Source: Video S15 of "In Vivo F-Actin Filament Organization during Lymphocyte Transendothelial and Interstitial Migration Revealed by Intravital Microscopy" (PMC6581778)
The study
The authors use confocal intravital microscopy of the mouse inguinal lymph node to film lymphocytes and their F-actin in and around high endothelial venules (HEVs), the vessels through which lymphocytes enter the node.

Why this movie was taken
It is one of a set testing inhibitors of actin regulators or myosin II. Two groups of LifeAct-GFP lymphocytes were injected intravenously into one wild-type mouse: untreated cells (green only) and cells pretreated with the formin inhibitor SMIFH2 and labelled with CellTracker Orange (magenta; they also carry LifeAct-GFP, so may look pink or white). LifeAct-GFP reports F-actin. Indigo is Alexa Fluor 647 anti-PECAM-1, outlining blood vessels. The drug progressively washes out after transfer. Single merged panel, about 25x, 1 frame per 30 s for about 60 min; printed clock 0:00:00 to 1:00:19. Scale bar 60 µm.

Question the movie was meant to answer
How do treated and untreated lymphocytes compare in their behaviour in and around the HEVs over the hour?

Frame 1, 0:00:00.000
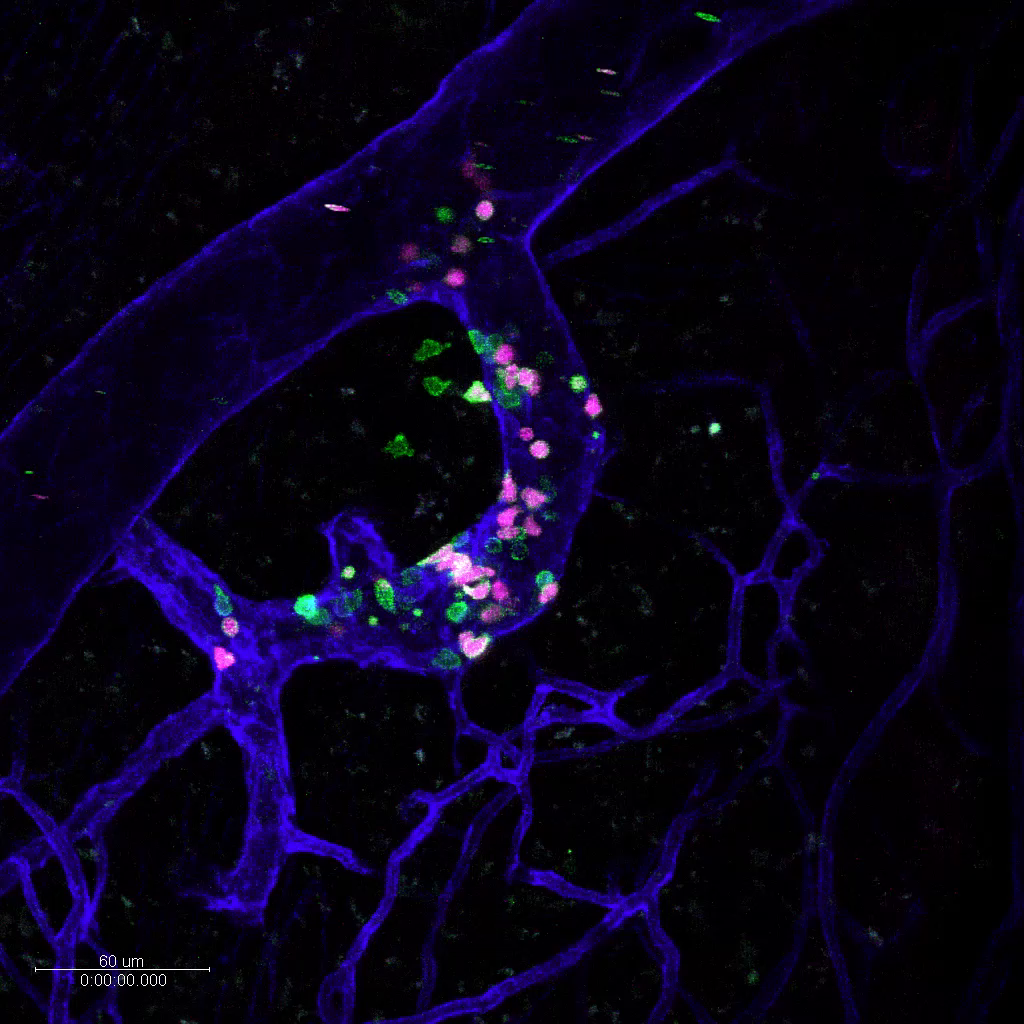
Lymphocytes enter a lymph node through high endothelial venules. In work on other nodes, they roll on L-selectin ligands, respond to chemokine, arrest through the integrin LFA-1, crawl, then squeeze between or through endothelial cells into the tissue. Each step after arrest needs F-actin remodelling. Formins build unbranched filaments, so pretreating one group with SMIFH2 asks whether these filaments are needed for crawling, crossing or interstitial migration, with untreated cells in the same vessel as the control. Because the drug washes out, any early defect may fade.

Here, both groups have already homed to the same curved venule, which PECAM-1 outlines where it joins a large collecting vein. Dozens of cells are held in the curved segment, while the thin capillaries are nearly empty, which fits selective capture by high endothelium. In the large vein, thin streaks are probably cells carried by the blood during the scan. SMIFH2-treated cells are therefore able to arrest; many are rounded and they crowd against the inner wall of the bend. The few cells clearly outside the venule, beside its upper limb, are mostly untreated and irregular in outline, suggesting they crossed first and are migrating. That hints at delayed exit of treated cells, but one frame cannot show rates, and cells overlying the vessel may be inside it or just above or below it.

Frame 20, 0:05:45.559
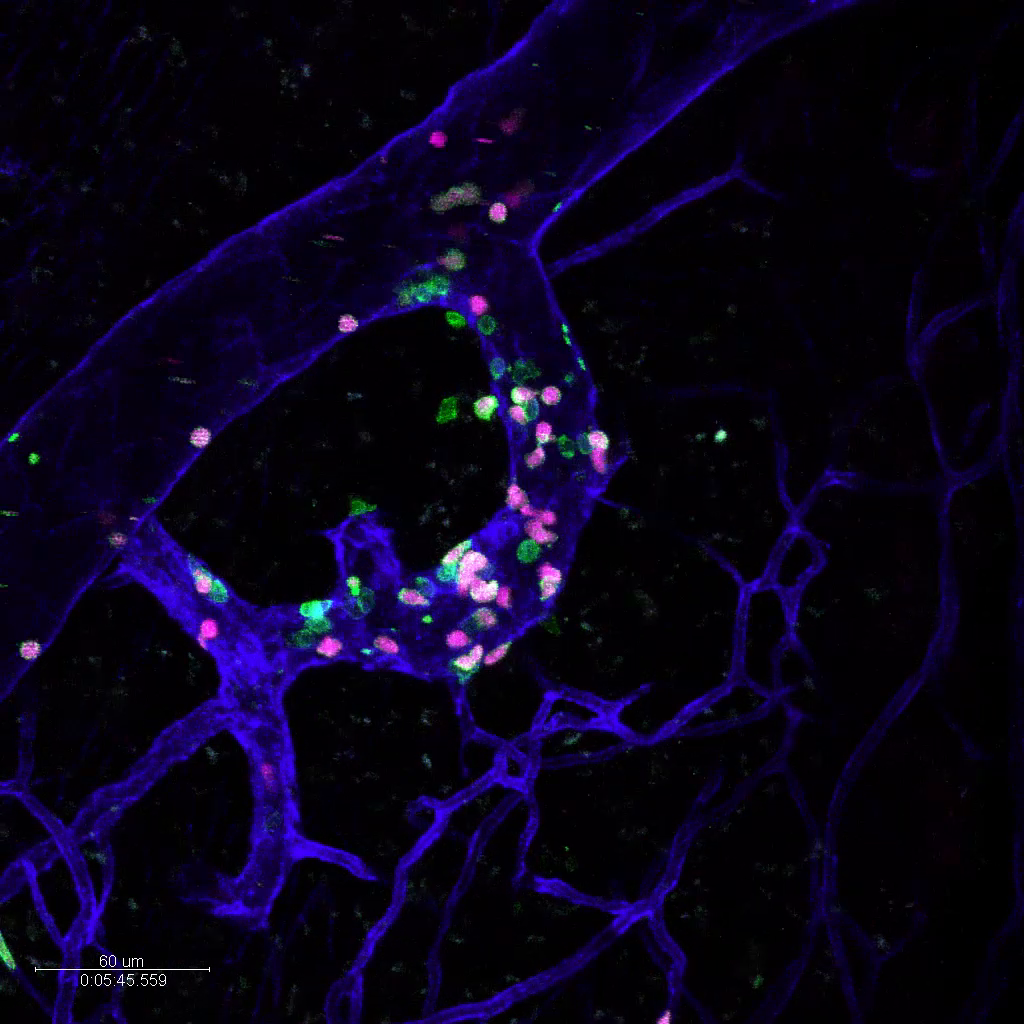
The two groups now behave differently outside the venule, while inside it both largely hold their place. An untreated lymphocyte in the tissue encircled by the bend travels about 30 µm in under three minutes, changing shape until it reaches the small side loop. That is roughly 10 µm/min, typical of actin-driven amoeboid migration in lymph nodes. Another faint untreated cell emerges at the outer wall of the lower bend between about 2 and 3 min, changes shape within roughly 10 µm of the endothelium, and is back against the wall at 5:45. That looks like a brief perivascular excursion, although it could also be a cell drifting through this depth.

Treated cells show no clear exit. Their cluster on the inner wall persists, and one with strong LifeAct signal stays parked at the wall's tissue side, suggesting it is partly or fully across but not advancing. Slowed crossing or migration from formin inhibition is plausible, though most untreated cells also remain in the venule.

Treated cells are not rigid: one elongates and moves about 40 µm along a capillary, crawling or pushed by blood. Round treated profiles along the large vein's wall are probably rolling or slow-flowing cells, perhaps one imaged repeatedly at successive depths.

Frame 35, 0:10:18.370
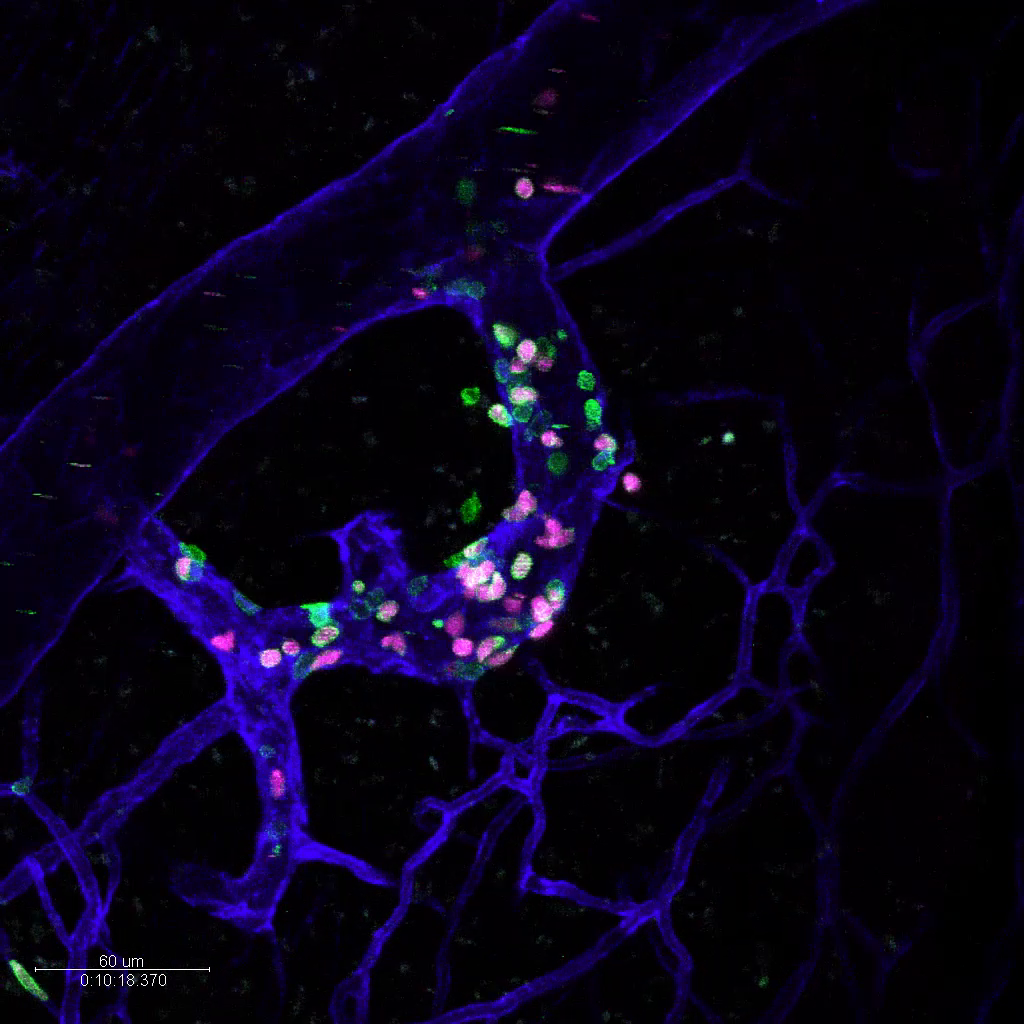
A SMIFH2-treated lymphocyte now appears to leave the venule, so residual formin inhibition does not block exit outright. The cell starts at the outer wall, stretches outward across the PECAM-1 outline within about two minutes, then rounds up just outside. Stretching is what a cell squeezing through endothelium should show, although entry into the small branch there is possible. Once out, it barely advances for over two minutes.

Untreated cells keep crawling meanwhile. Two follow the tissue side of the inner wall, covering roughly 25–30 µm in 4.5 minutes (about 6–7 µm/min) while changing outline, probably guided by perivascular stromal fibres. The bright treated cell parked beside that wall still does not move. The contrast hints that formin filaments matter for migration after crossing, but few cells are involved. In other nodes, untreated lymphocytes also spend time in a narrow channel between the endothelium and its stromal sheath, usually crawling at about 4–5 µm/min (PMC9715433). Staying near the wall is therefore normal; staying still is what stands out.

Inside, the treated cluster persists, and untreated cells now line the outer wall too.

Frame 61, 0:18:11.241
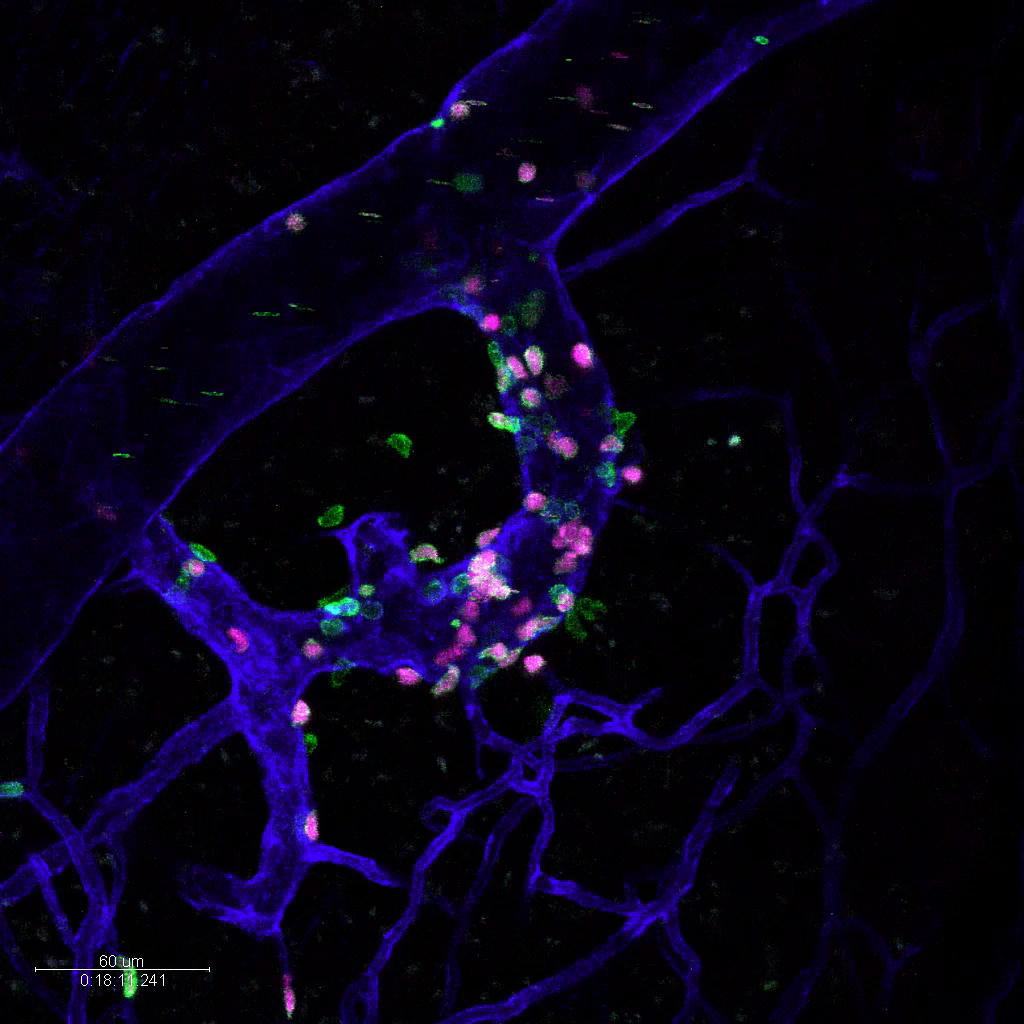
Lymphocytes of both groups are now leaving the venule, and crossing itself looks similarly quick in both. On the lower wall near the branch, an untreated cell stretches across the PECAM-1 outline, then rounds up just outside within about 90 seconds, as expected for a cell squeezing through endothelium. It then covers only about 11 µm in the next four minutes, so slow departure is not unique to treated cells. A treated cell elongates along the wall behind it and reaches the same spot. Other untreated cells appear beyond the outer wall; the faint group at the bend may have risen from another depth.

At the lower bend, a SMIFH2-treated cell stretches across the outline and is outside within about a minute, near 16 min. Another, probably treated, sits off the inner wall with strong LifeAct signal at one edge. The earlier treated exit and the parked cell by the inner wall barely move in eight minutes. An untreated cell meanwhile travels about 30 µm away from the wall into the tissue.

This favours slowed departure after crossing over blocked crossing, for some treated cells. Washout could explain the new treated exits, though chance timing could too; the treated cluster inside persists.

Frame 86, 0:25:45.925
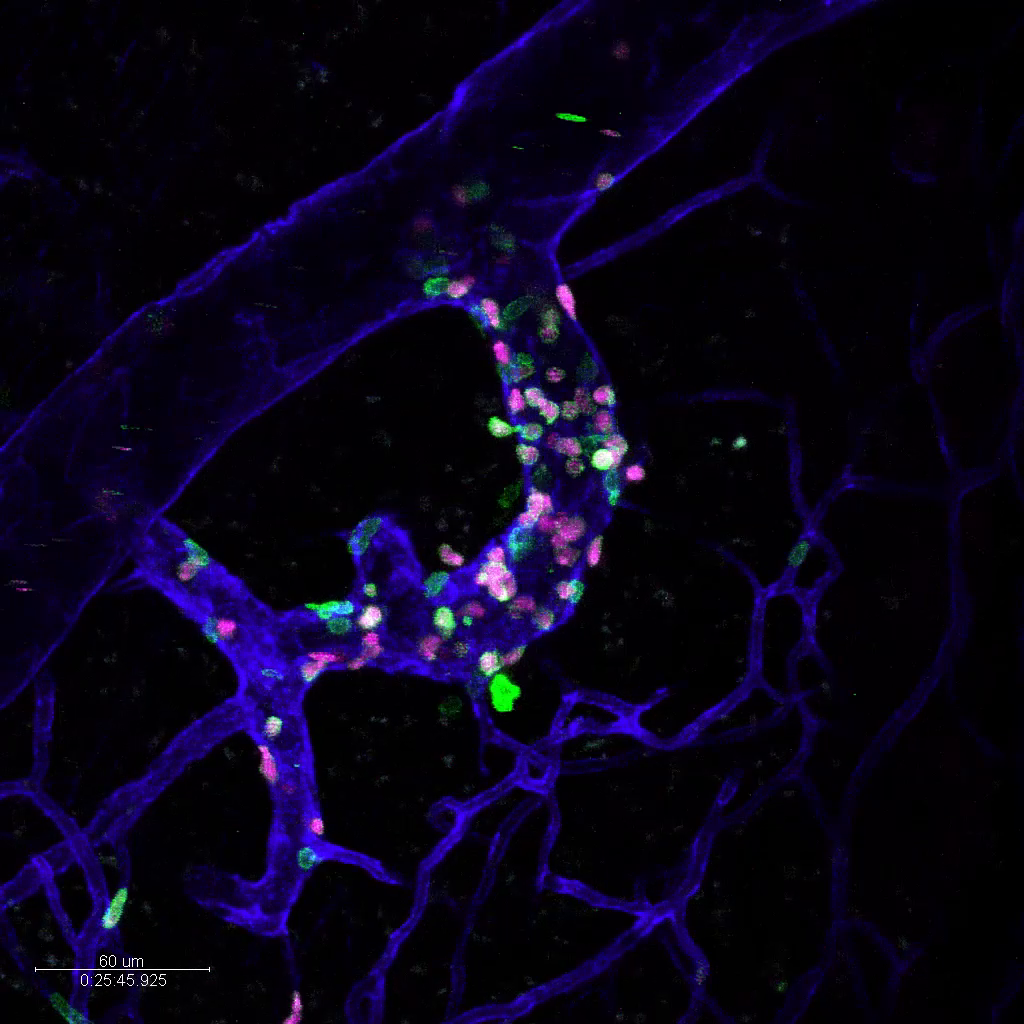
Some SMIFH2-treated lymphocytes now cross and migrate as fast as untreated ones while others stay stuck, so the treated group is mixed rather than uniformly slowed. One slips through the lower wall within about a minute near 18.5 min, puts out pointed protrusions and covers a path of about 35 µm in under four minutes (roughly 9 µm/min). It swings back against the wall by 22 min and is lost. The treated cell outside the lower bend also returns to the outline, by 20 min. A third creeps from the lower wall onto the branch and reaches its far edge. Another edges past the side loop, covering only about 12 µm in six minutes before it too is lost. An untreated cell in the encircled tissue covers roughly 35 µm and ends against or over the loop.

The treated cell beyond the outer wall has barely moved for 15 minutes. The LifeAct-bright cell parked at the inner wall shows a thin neck across the PECAM-1 outline, so its rear may still be held in the endothelium. Fading inhibition or uneven drug effect could explain this mixture.

The venule remains crowded in both groups, so entry seems at least to match exit. A very LifeAct-bright, lobed untreated cell comes out at the lower bend within about a minute.

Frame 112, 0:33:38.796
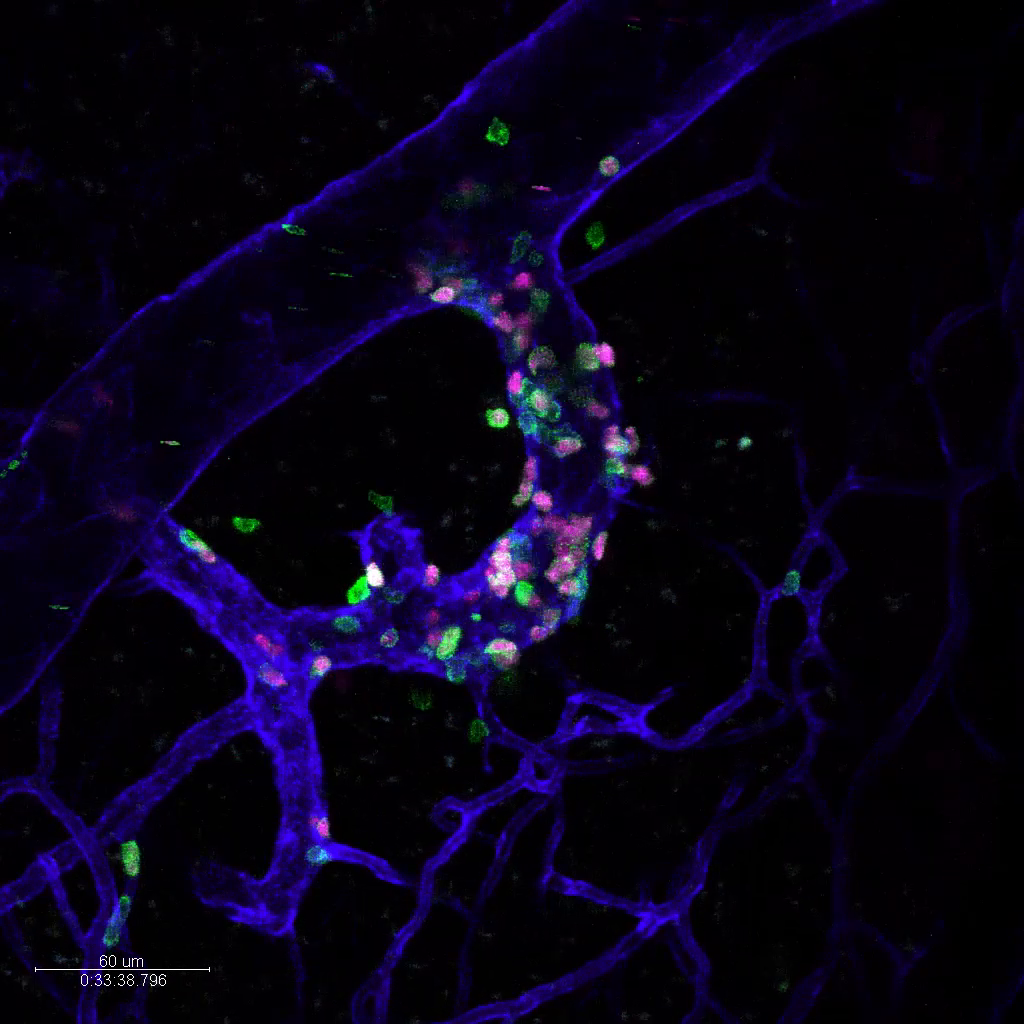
Treated lymphocytes again range from migrating freely to stalling. The treated cell that crept over the branch leaves its far side, elongates, and travels about 23 µm beside it in three minutes (7–8 µm/min) before dropping from view near 29 min. Another squeezes through the lower wall within about a minute near 29 min, moves roughly 10 µm, then lingers and fades. A third follows the outer wall of the upper limb at about 5 µm/min, though which side of the endothelium it is on is unclear. These compare with an untreated cell leaving the side loop, which covers about 30 µm of tissue in under seven minutes.

The LifeAct-bright treated cell held by a neck at the inner wall frees its rear near 28 min. That fits a very slow crossing, though a tail stuck outside the endothelium could look similar. It then rounds up and barely advances for over five minutes, so detachment alone does not start migration. The treated cell beyond the outer wall also stays close to where it was.

The very bright lobed untreated cell, which looks larger than its neighbours and may be an activated cell or another leukocyte, keeps reshaping but turns back to the venule before vanishing. Exit need not commit a cell to leave the perivascular zone. The treated cluster inside persists.

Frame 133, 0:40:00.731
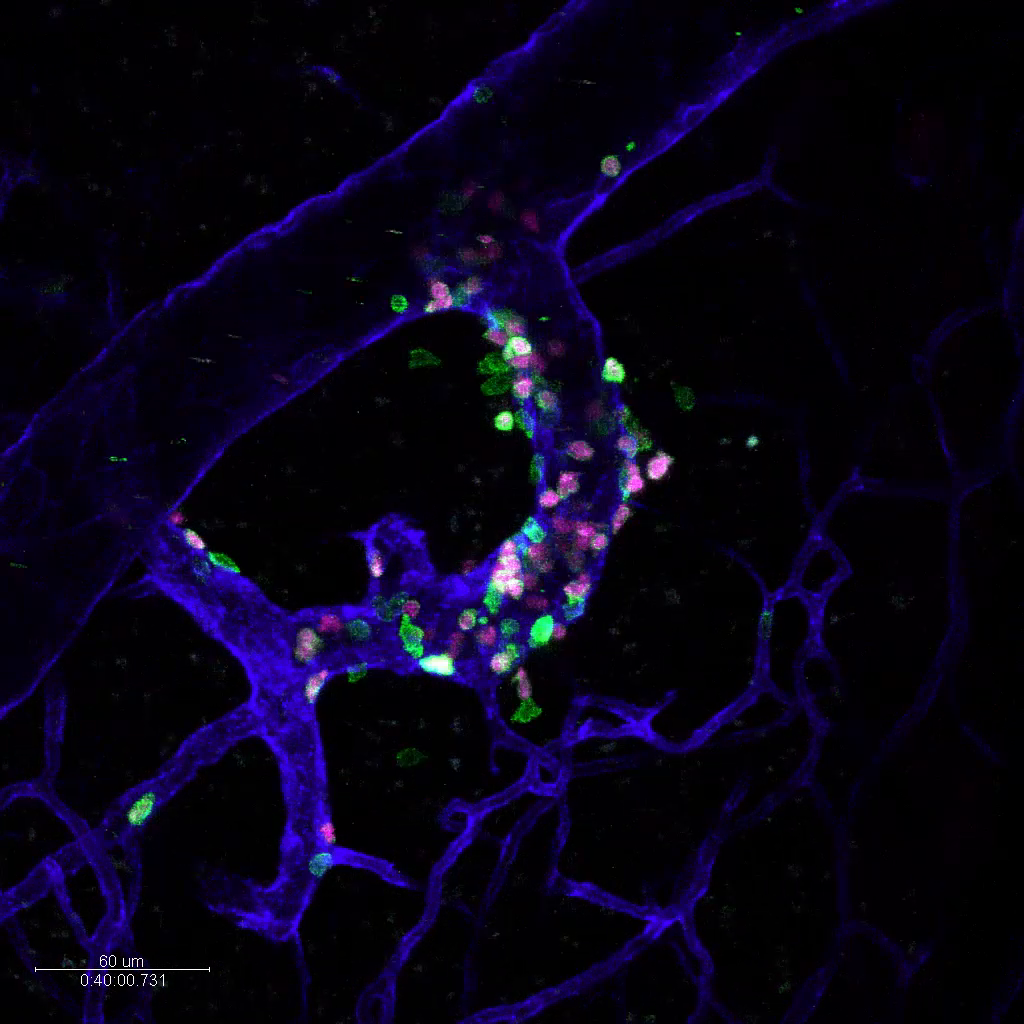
Some SMIFH2-treated lymphocytes cross and leave at close to untreated pace, as a few did earlier, so this extends the mixed pattern and does not by itself show drug recovery. Near the left branch, one treated cell elongates across the PECAM-1 outline and is clear within about two and a half minutes, travelling roughly 20 µm in all before leaving view. Another, first seen outside the lower bend, covers some 20 µm in two minutes with a pointed front, and a third extends outward there at the end. Washout is one explanation; cells that took up less drug are another. Others remain stuck: the LifeAct-bright cell freed from the inner wall has stayed put for about 11 minutes, and the inner-wall treated cluster persists, though the neighbouring one has thinned.

Untreated cells also leave. One moves 20 µm from the upper inner wall in about four minutes, and two more appear behind it.

A bright untreated cell beside the side loop moves the other way, drawing a thin tail across the outline. It may be re-entering the venule, or crawling over it, since depth is unresolved.

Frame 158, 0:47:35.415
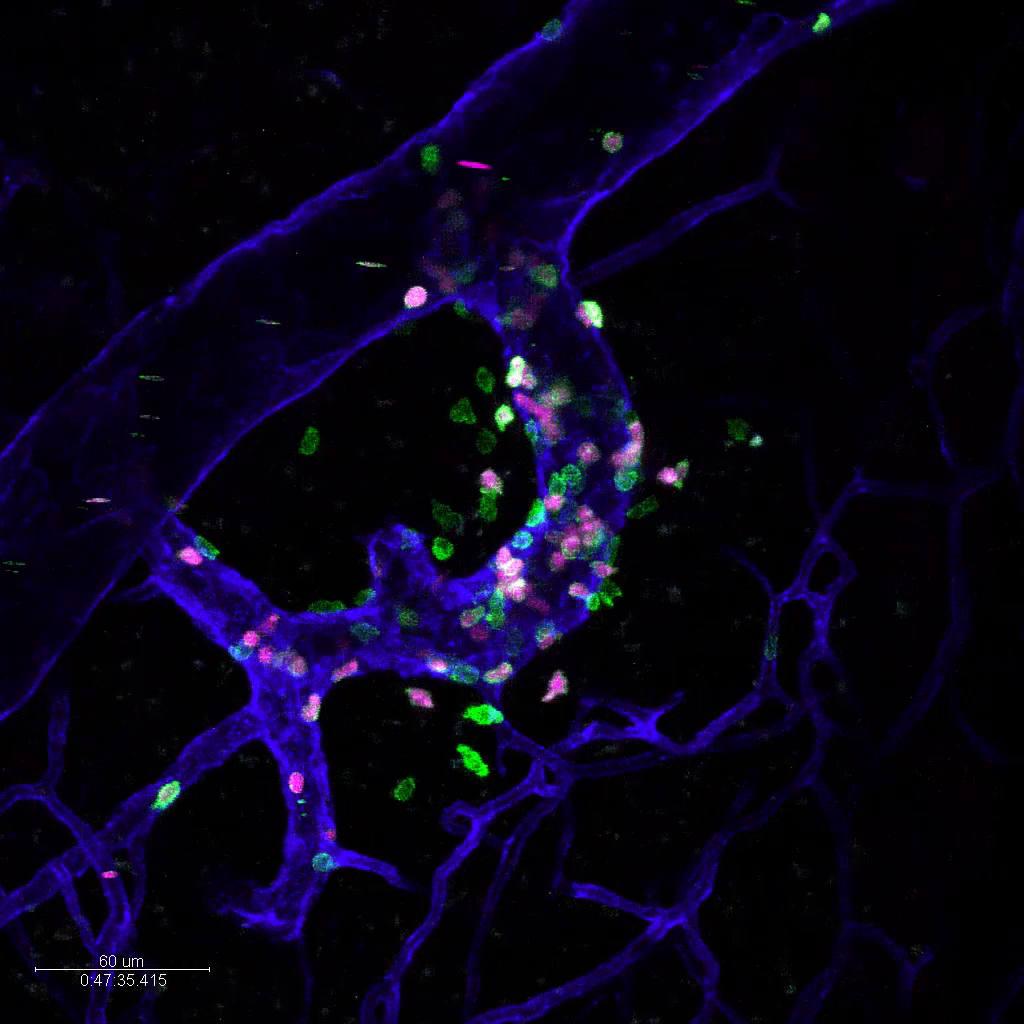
Exit now speeds up in both groups, and lymphocytes seem to share an exit site. Two LifeAct-bright untreated cells pass through the lower wall just left of the branch between about 42.5 and 46 min, and a treated cell emerges beside the first by 43.5 min, all within several micrometres of one another. In popliteal nodes, successive lymphocytes cross high endothelium at the same preferred sites (PMC9715433); that may explain this sequence.

Untreated cells disperse more freely. About seven now occupy the tissue inside the bend, up from three or four, and one appears to travel about 45 µm at 7–8 µm/min.

Treated cells remain mixed. The one from the shared site moves roughly 18 µm in 2.5 minutes, but another, newly outside the inner wall by 43.5 min, stretches and then gains only about 9 µm in four. The cell extending below the bend earlier covers about 11 µm in 7.5 minutes despite its irregular shape, so near-untreated pace is not general. The bright cell freed near 28 min still hasn't left, perhaps because it is damaged or tethered rather than still inhibited.

